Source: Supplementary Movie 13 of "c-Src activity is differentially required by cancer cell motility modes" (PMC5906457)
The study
The authors change the activity of the tyrosine kinase Src in human BRAF V600E mutant melanoma A375 cells, with drugs or by expressing Src variants, and film the cells on adhesive glass, on uncoated glass, in collagen, or squeezed under a slab of PDMS.

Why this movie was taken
It shows the inactive Src mutant, K295R, in a highly confined cell. The slab is held up by beads about 3 µm across. Spinning disk confocal, central Z-section. Two grayscale panels of the same field: left, EGFP-tagged c-Src K295R (labelled in green text); right, a FusionRed-tagged marker. The label in the frames says paxillin (a focal adhesion protein), but the legend says F-tractin (an F-actin marker); which is correct is unsure. The printed clock runs from 0 to 152 min over 77 frames, about 2 min apart. No scale bar is seen in the two frames checked.

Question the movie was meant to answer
How do the shape, surface and position of a confined cell expressing inactive Src change over time, and where are the two tagged proteins?

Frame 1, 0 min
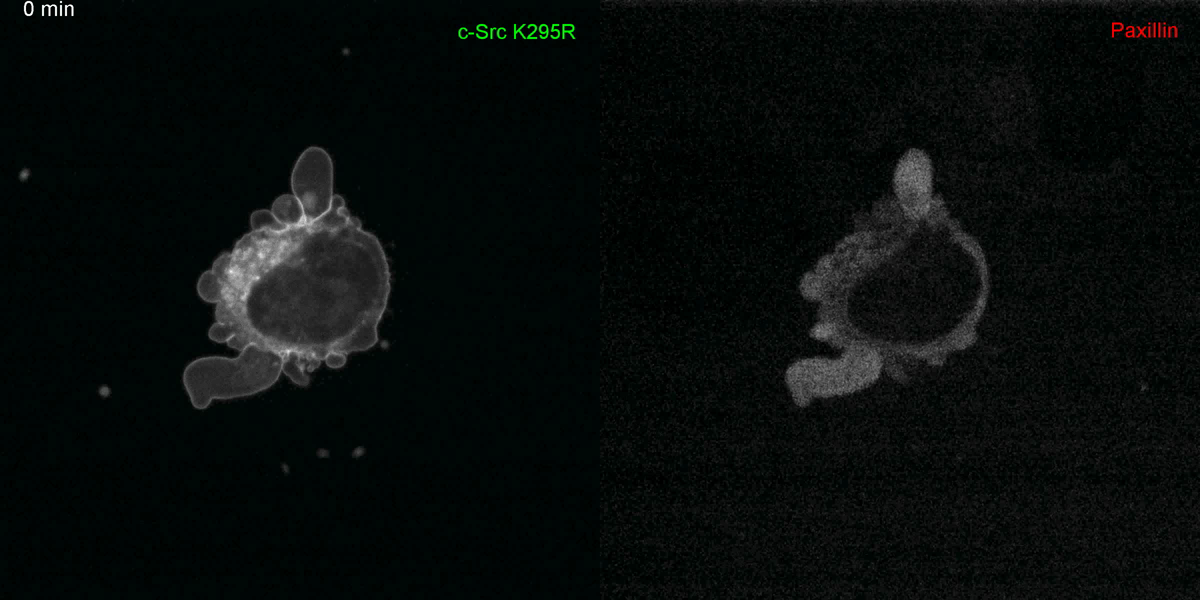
This is an A375 melanoma cell flattened to about 3 µm, a confinement in which these cells are known to swap adhesion-based crawling for blebbing. Myosin II contracts the actin cortex and pressurises the cytoplasm; where membrane detaches from cortex or the cortex breaks, cytosol pushes out a bleb, which a new cortex normally pulls back. In other work, one large bleb can persist as a "leader bleb", and cortical flow along it drives the cell forward with little adhesion. Src, a kinase anchored to membranes by a lipid tail, can remodel adhesions and the cortex. K295R disables its ATP-binding site, so the movie probes blebbing and movement with an inactive Src, although endogenous Src may remain.

The cell is already blebbing strongly: small round blebs stud much of its margin, and two large ones, one with a narrow neck and one long and bent, project from different sides, so no single leader dominates. Src K295R outlines the cell and bleb membranes and concentrates in a mottled pool beside the nucleus, probably endosomes or Golgi. The FusionRed marker fills the large blebs, spares the nucleus, and shows neither adhesion plaques nor a sharp cortex. That suggests soluble protein in organelle-poor cytosol, fitting paxillin better than F-tractin, without settling it.

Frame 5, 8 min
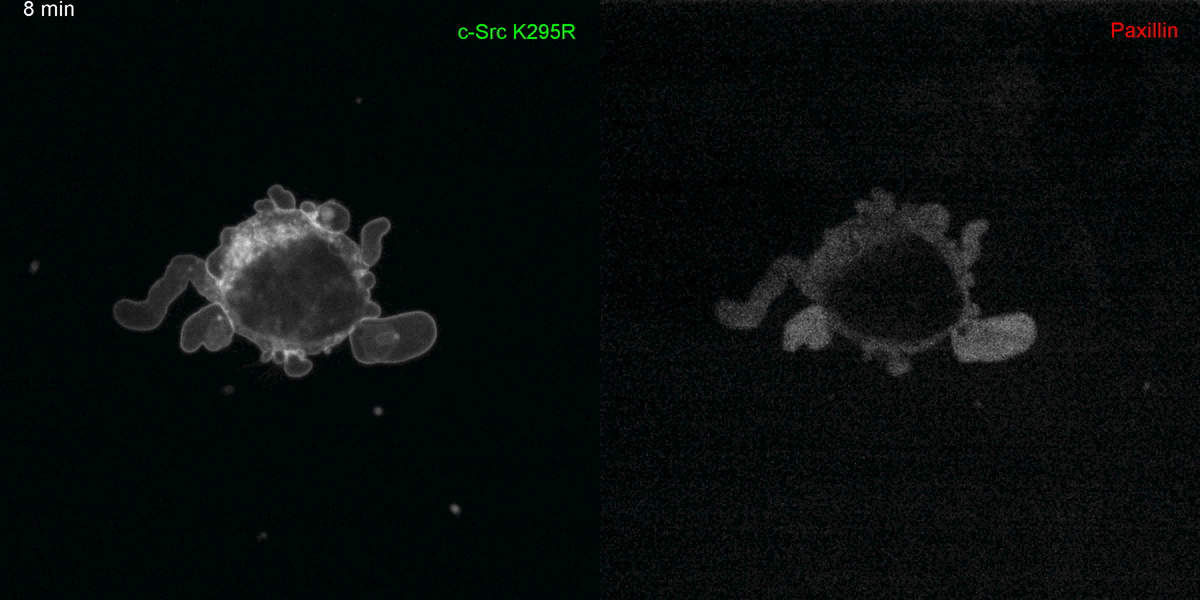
The cell keeps remaking its large blebs without keeping any one as a leader. The two original ones first become rounder, as expected when tension tightens the envelope. They then shrink by 8 min, probably as a rebuilt actomyosin cortex contracts and returns cytosol to the body.

Meanwhile pressure finds new weak points: a long bleb appears on the opposite flank by 4 min, swings sideways and then widens, and by 8 min a slender, bent one extends on the other side. The smooth margin beside the nucleus had already broken into small blebs by 2 min. With outflow in competing directions, the cell body stays nearly in place, although the nucleus changes shape.

Src K295R outlines old and new blebs alike, consistent with its membrane anchor. The FusionRed marker stays diffuse in blebs, with no growing cortical rim, so actin reassembly is inferred. Two-minute sampling is probably too slow to follow single small blebs.

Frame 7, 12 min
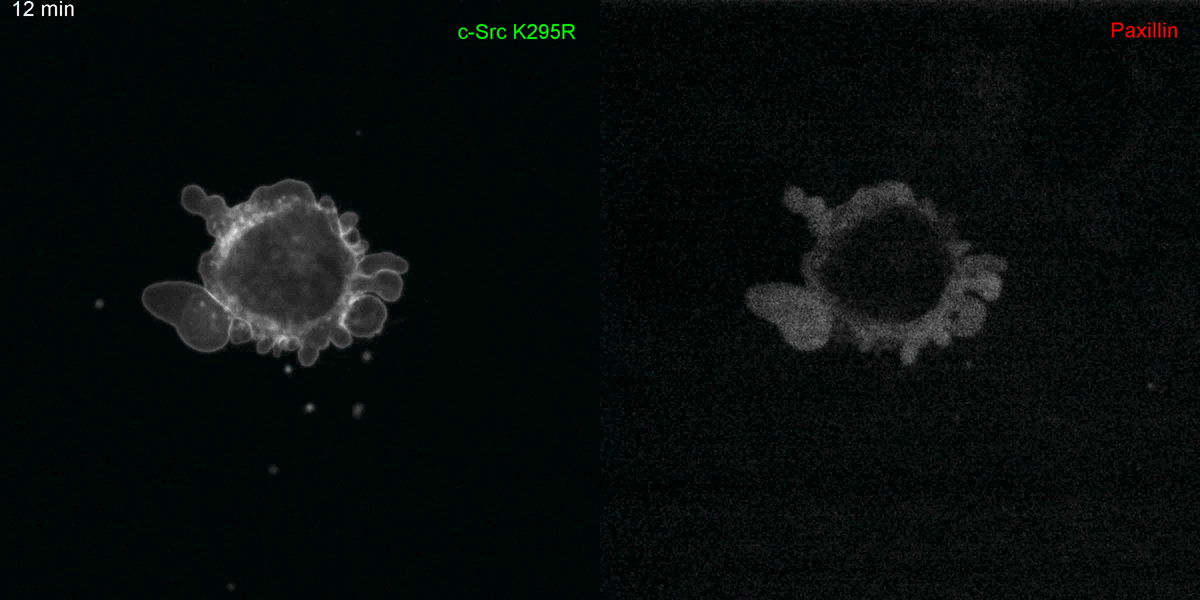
The cell redirects its bleb outflow again, and still no leader bleb takes over. The large bleb that had widened by 8 min becomes shorter and rounder at 10 min and is a small sphere by 12 min, probably because a rebuilt cortex squeezes its cytosol back. Two finger-like blebs grow beside it.

On the opposite flank, the slender protrusion is replaced by a broad-based, tapering bleb, then by a larger two-lobed one. Src K295R marks a curved boundary between its lobes, so a second bleb may have burst from the first, although two overlapping blebs would look similar. A beaded protrusion on the upper flank suggests uneven constriction along its length.

The nucleus passes from oval through angular to nearly round, as expected if changing cortical forces deform it. The body shifts only slightly, by a fraction of a nuclear diameter. The FusionRed marker stays diffuse, leaving its identity unsettled.

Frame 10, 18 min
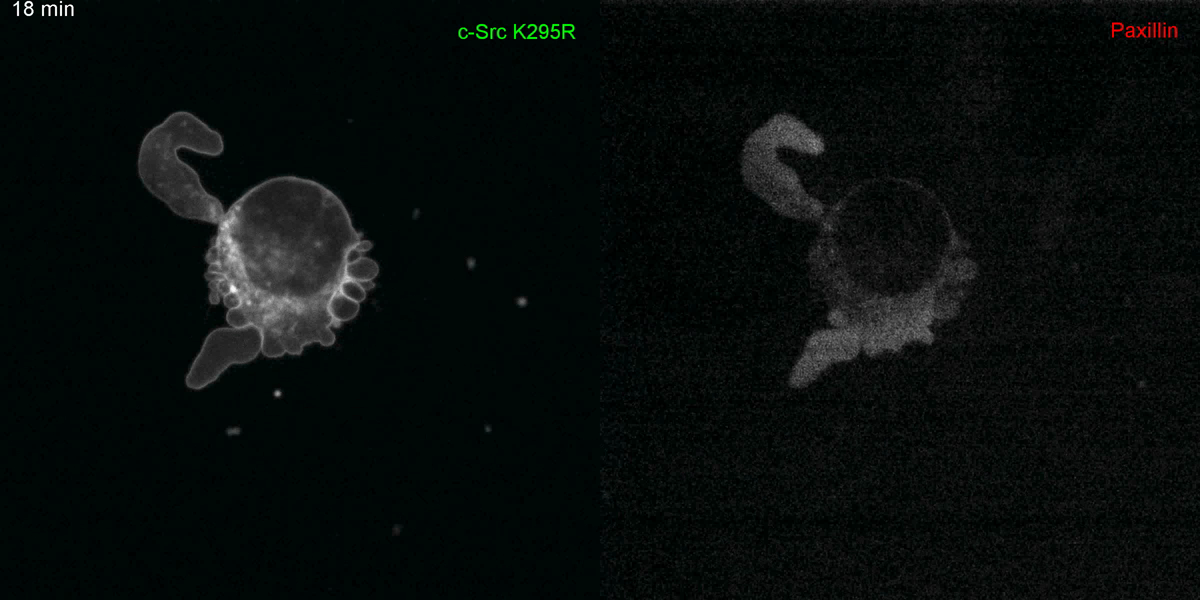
The cell now pushes one bleb much farther than before, but a second one soon competes with it. The two-lobed bleb shortens at 14 min and only a small sphere remains near its site at 16 min, while cytosol bursts from the upper flank as a tube about as long as the nucleus is wide. By 18 min the tube has thickened and hooked back, still joined by a narrow neck, probably a contractile cortical collar. A tapering bleb has meanwhile grown from the opposite flank.

The nucleus shifts about a quarter of its diameter toward the tube's side and rounds up against a smooth margin. Little cytosol remains there to inflate blebs, so they crowd the rest of the edge. The margin itself does not advance, so this is internal rearrangement, not migration.

Src K295R puncta inside the tube suggest that vesicles are carried in. The FusionRed marker fills both large blebs; its faint line around the nucleus could be cortex or just a thin cytosol layer.

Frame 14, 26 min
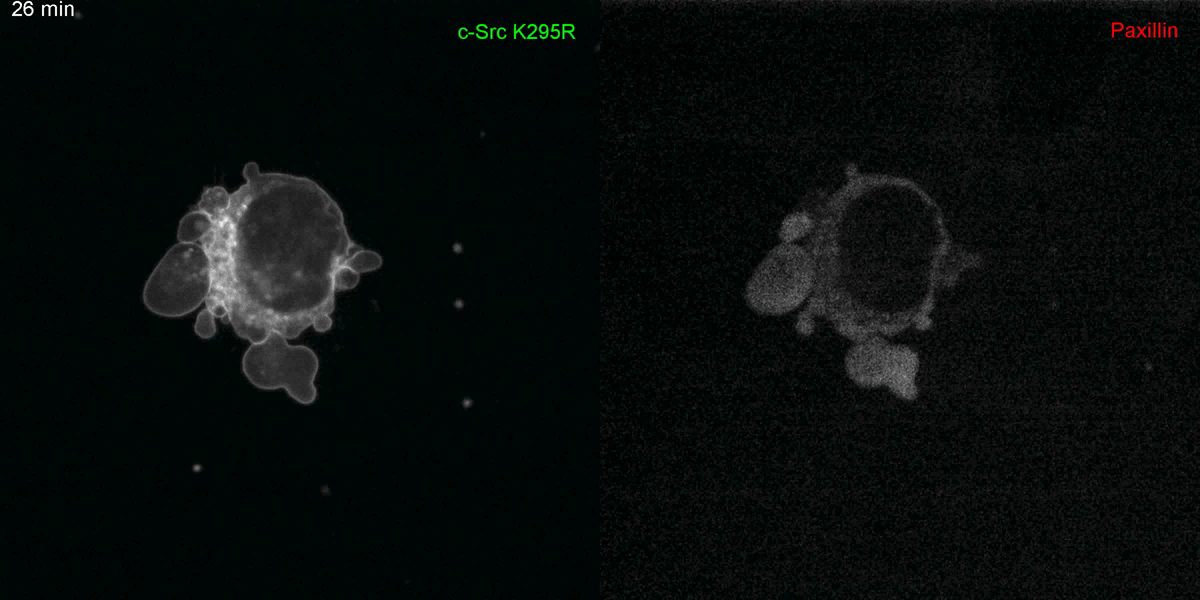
The cell takes back its longest bleb and sends cytosol out elsewhere, so even this far-reaching protrusion did not become a leader. The hooked tube shortens and thickens at 20 min, is a compact oval by 22 min, and only small blebs remain near its site at 26 min. Such stepwise shrinkage fits a rebuilt cortex contracting slowly. A new bent tube, by contrast, reaches full length on the neighbouring flank between 20 and 22 min, as expected of pressure-driven outflow, then condenses into an ovoid. The tapering bleb rounds up, and a slender, then lobed, narrow-necked bleb takes over on the lower flank.

Small blebs become fewer by 26 min, perhaps because the large ones relieve pressure. The nucleus becomes oval and withdraws from the smooth margin, while the cell body barely moves.

Src K295R still marks every bleb membrane, with puncta in the new tube. The FusionRed rim beside the nucleus strengthens as that gap widens, favouring a cytosol layer, although cortical actin is not excluded.

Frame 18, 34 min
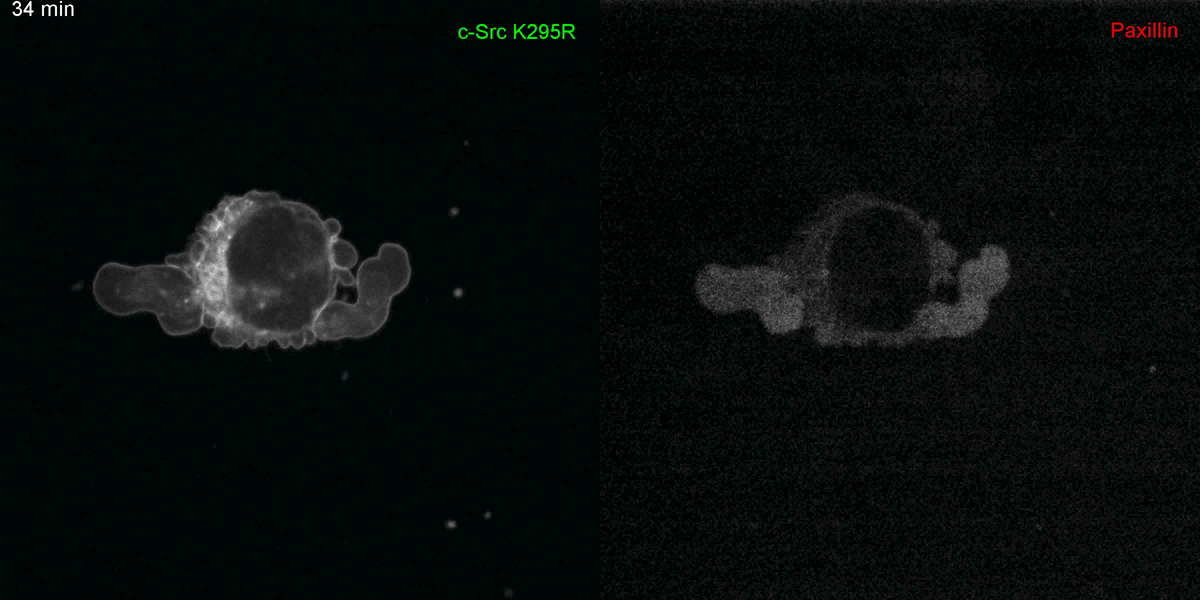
The cell again trades old blebs for new ones, now ending with two long blebs on opposite flanks, so its outflow pulls in no single direction. The ovoid bleb rounds and shrinks at 28 min and is gone by 30 min, while a slender finger near its old site lengthens into a bulb-tipped tube, probably taking up some of the returned cytosol. By 32 min this tube has swung outward, suggesting it is barely attached to the substrate, and by 34 min it is shorter and thicker.

The lower bleb loses its lobes, rounds up, then becomes a small crinkled sphere before disappearing. Crinkling is expected when a contracting cortex gathers up slack membrane, which supports the earlier inference. As it shrinks, a bent bleb bursts from the neighbouring flank and lengthens by 34 min.

The nucleus and body shift by only about a fifth of a nuclear diameter. Src K295R marks bleb membranes and puncta inside the tube; the FusionRed marker stays diffuse, without adhesion plaques.

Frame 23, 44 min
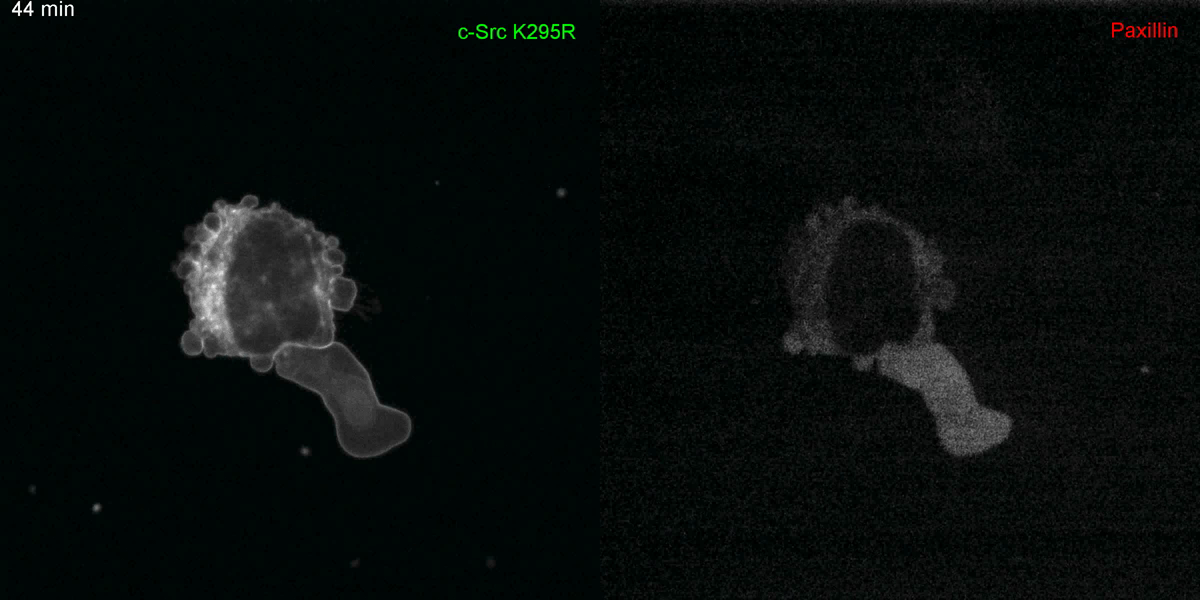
The cell now concentrates its outflow into one large bleb, the nearest it has come to a leader, but the body barely follows. Of the two opposing blebs, one shortens and rounds at 36 min and is only a small bleb by 38 min. The other loses its bend, thickens into an oval by 40 min and shrinks to a small bud by 44 min. As they retract, a slender bleb emerges on the lower flank by 38 min, widens, curls at 42 min and straightens into a thick tube by 44 min, probably inflated partly by the returned cytosol.

Faint Src K295R-positive threads beside the shrunken bud may be membrane tethers, suggesting weak local attachment. Src K295R also marks the boundary across the tube's base, and a brighter patch inside it may be membrane tilted into the section. The FusionRed marker fills the tube evenly, without a cortical rim or plaques.

The nucleus lengthens but shifts only about a tenth of its length, so persistence and traction remain unproven.

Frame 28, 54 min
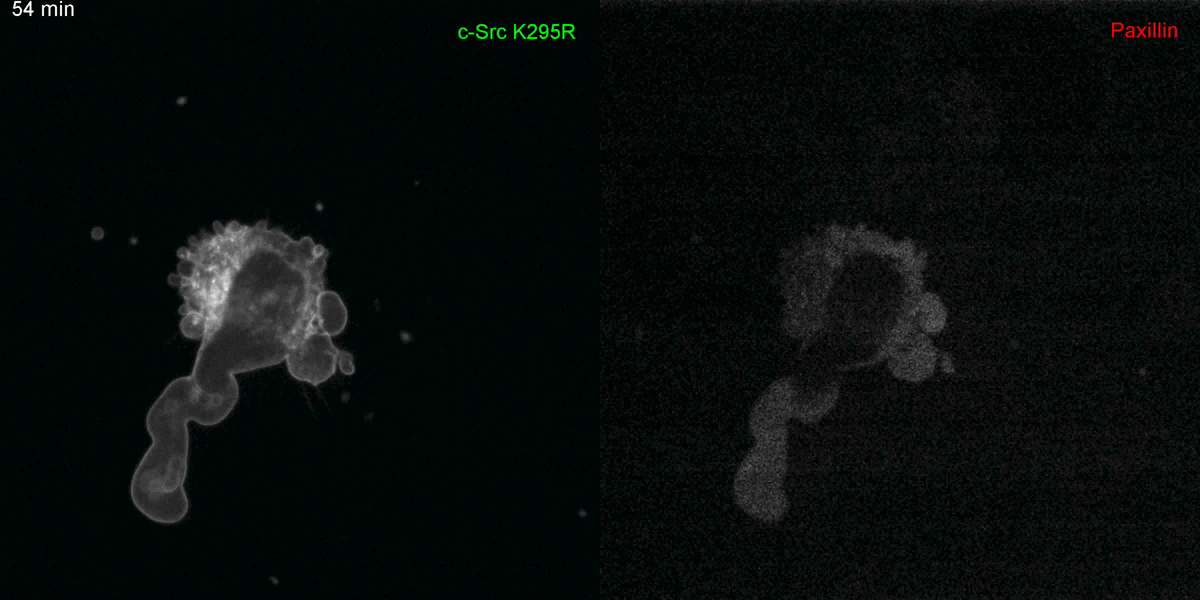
The cell abandons its near-leader bleb and redirects its outflow, this time apparently pushing part of the nucleus toward the new exit. The thick tube swings and broadens into an oval by 48 min, is spherical by 52 min and small by 54 min, probably squeezed by a rebuilt cortex. A slender bleb on the opposite lower flank thickens and shortens, then a chain of connected blebs grows beside it from 50 min and becomes a long, constricted tube by 54 min.

The nucleus lengthens from 46 to 50 min with its lower end pressed against the margin. By 52 min that end tapers toward the tube's neck, and by 54 min it has entered it as a smooth lobe. The lobe is poor in Src K295R and excludes the FusionRed marker, which fills ordinary blebs, so it is probably a nuclear herniation driven by pressure and contraction.

The rear margin follows by about a fifth of a nuclear diameter, a modest shift rather than proven migration. Src K295R-positive threads beside the shrunken bleb again suggest membrane tethers; the FusionRed marker shows no plaques.

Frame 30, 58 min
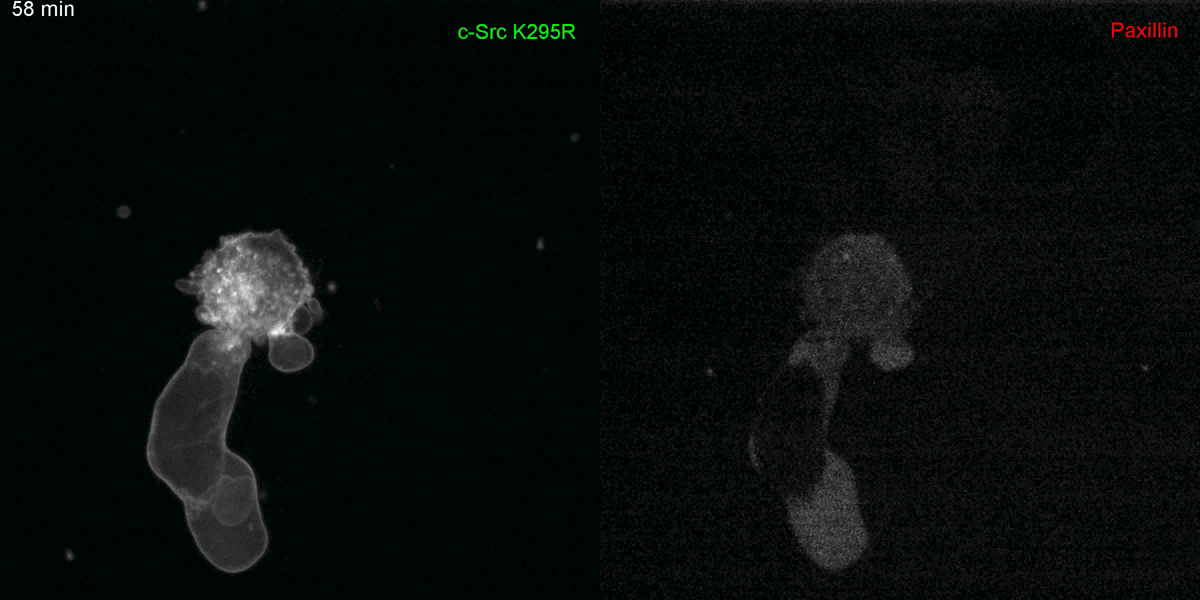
The cell squeezes its whole nucleus out of the body and into the constricted tube, so the lobe I called a herniation was the start of complete nuclear translocation. At 56 min the nucleus spans the neck; by 58 min it lies wholly within the widened tube, having moved more than its own width. It still excludes the FusionRed marker, which fills the tip ahead and a thin strip alongside.

The body becomes smaller and rounder, with fewer small blebs, and Src K295R-rich organelles spread into the vacated space. This fits rear cortical contraction driving cytosol and nucleus through the neck, although cytoskeletal pulling is possible. Faint Src K295R lines across the nucleus may be folds in its envelope or in overlying membrane.

The tube, with its nucleus and much cytosol, is now a stronger leader candidate, but the organelle-filled body has barely followed. The Src K295R-outlined oval near the tip contains FusionRed signal, arguing against a nuclear fragment.

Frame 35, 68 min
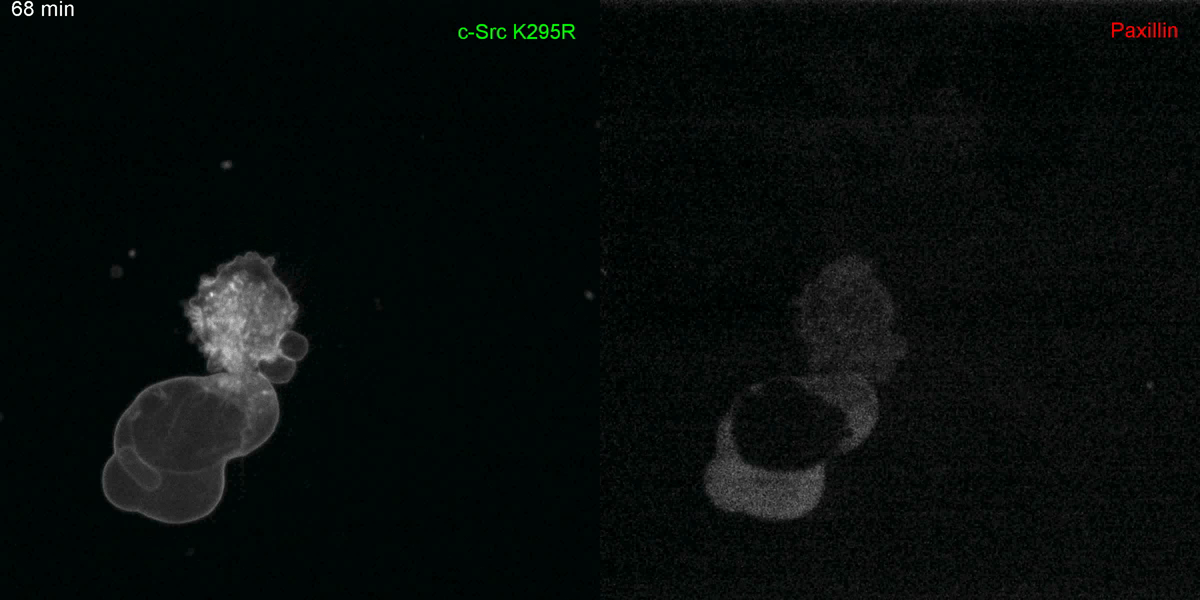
The cell keeps its nucleus in the protrusion but stops extending it, so the stronger leader candidate becomes a short, wide compartment. The tip retreats toward the body as the tube swings and broadens, with the sharpest turn between 66 and 68 min, again suggesting weak anchorage. The nucleus changes from a long body at 58 min to a broader oval, probably recovering once clear of the neck; a kink along its edge at 64 to 66 min has largely smoothed by 68 min.

Cytosol carrying the FusionRed marker now collects both ahead of and behind the nucleus. Src K295R-rich organelles extend through the neck but stay behind the nucleus, and the body follows by only about a fifth of its diameter. Unless cortical tension pulls the two halves together, this is redistribution more than migration.

Small blebs persist on the body. The Src K295R-outlined oval near the tip changes shape without excluding FusionRed, so a membrane fold is possible. No adhesion plaques appear.

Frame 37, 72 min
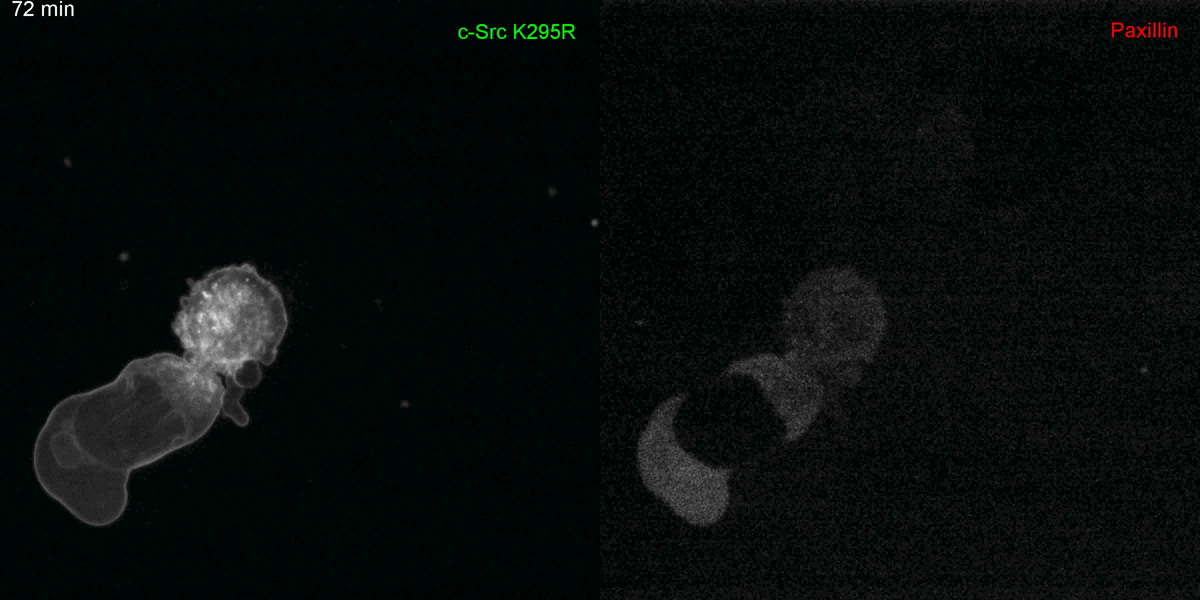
The cell resumes extending its nucleus-bearing protrusion, which lengthens and swings sideways, and the body begins to follow, though much less. The nucleus moves by roughly half its length, about two thirds of it between 70 and 72 min, while the body shifts by only about a tenth of that length. The leader candidate therefore recovers, but true migration is still unproven.

Cytosol carrying the FusionRed marker first bulges to one side of the tip at 70 min, then forms a curved, lobed cap by 72 min, as expected if pressure finds a new weak stretch of cortex. The cytosol bulge comes before most of the nuclear movement, as expected if outflow leads and the nucleus follows. The nucleus now nearly spans the compartment, separating this cap from the cytosol behind it, so it may restrict flow like a plug.

Src K295R-rich organelles gather more densely behind the nucleus, past the neck, which stays tight. The body becomes rounder with fewer small blebs, fitting continued cortical contraction, while a bleb beside the neck narrows into a small finger. No adhesion plaques or FusionRed cortical rim appear.

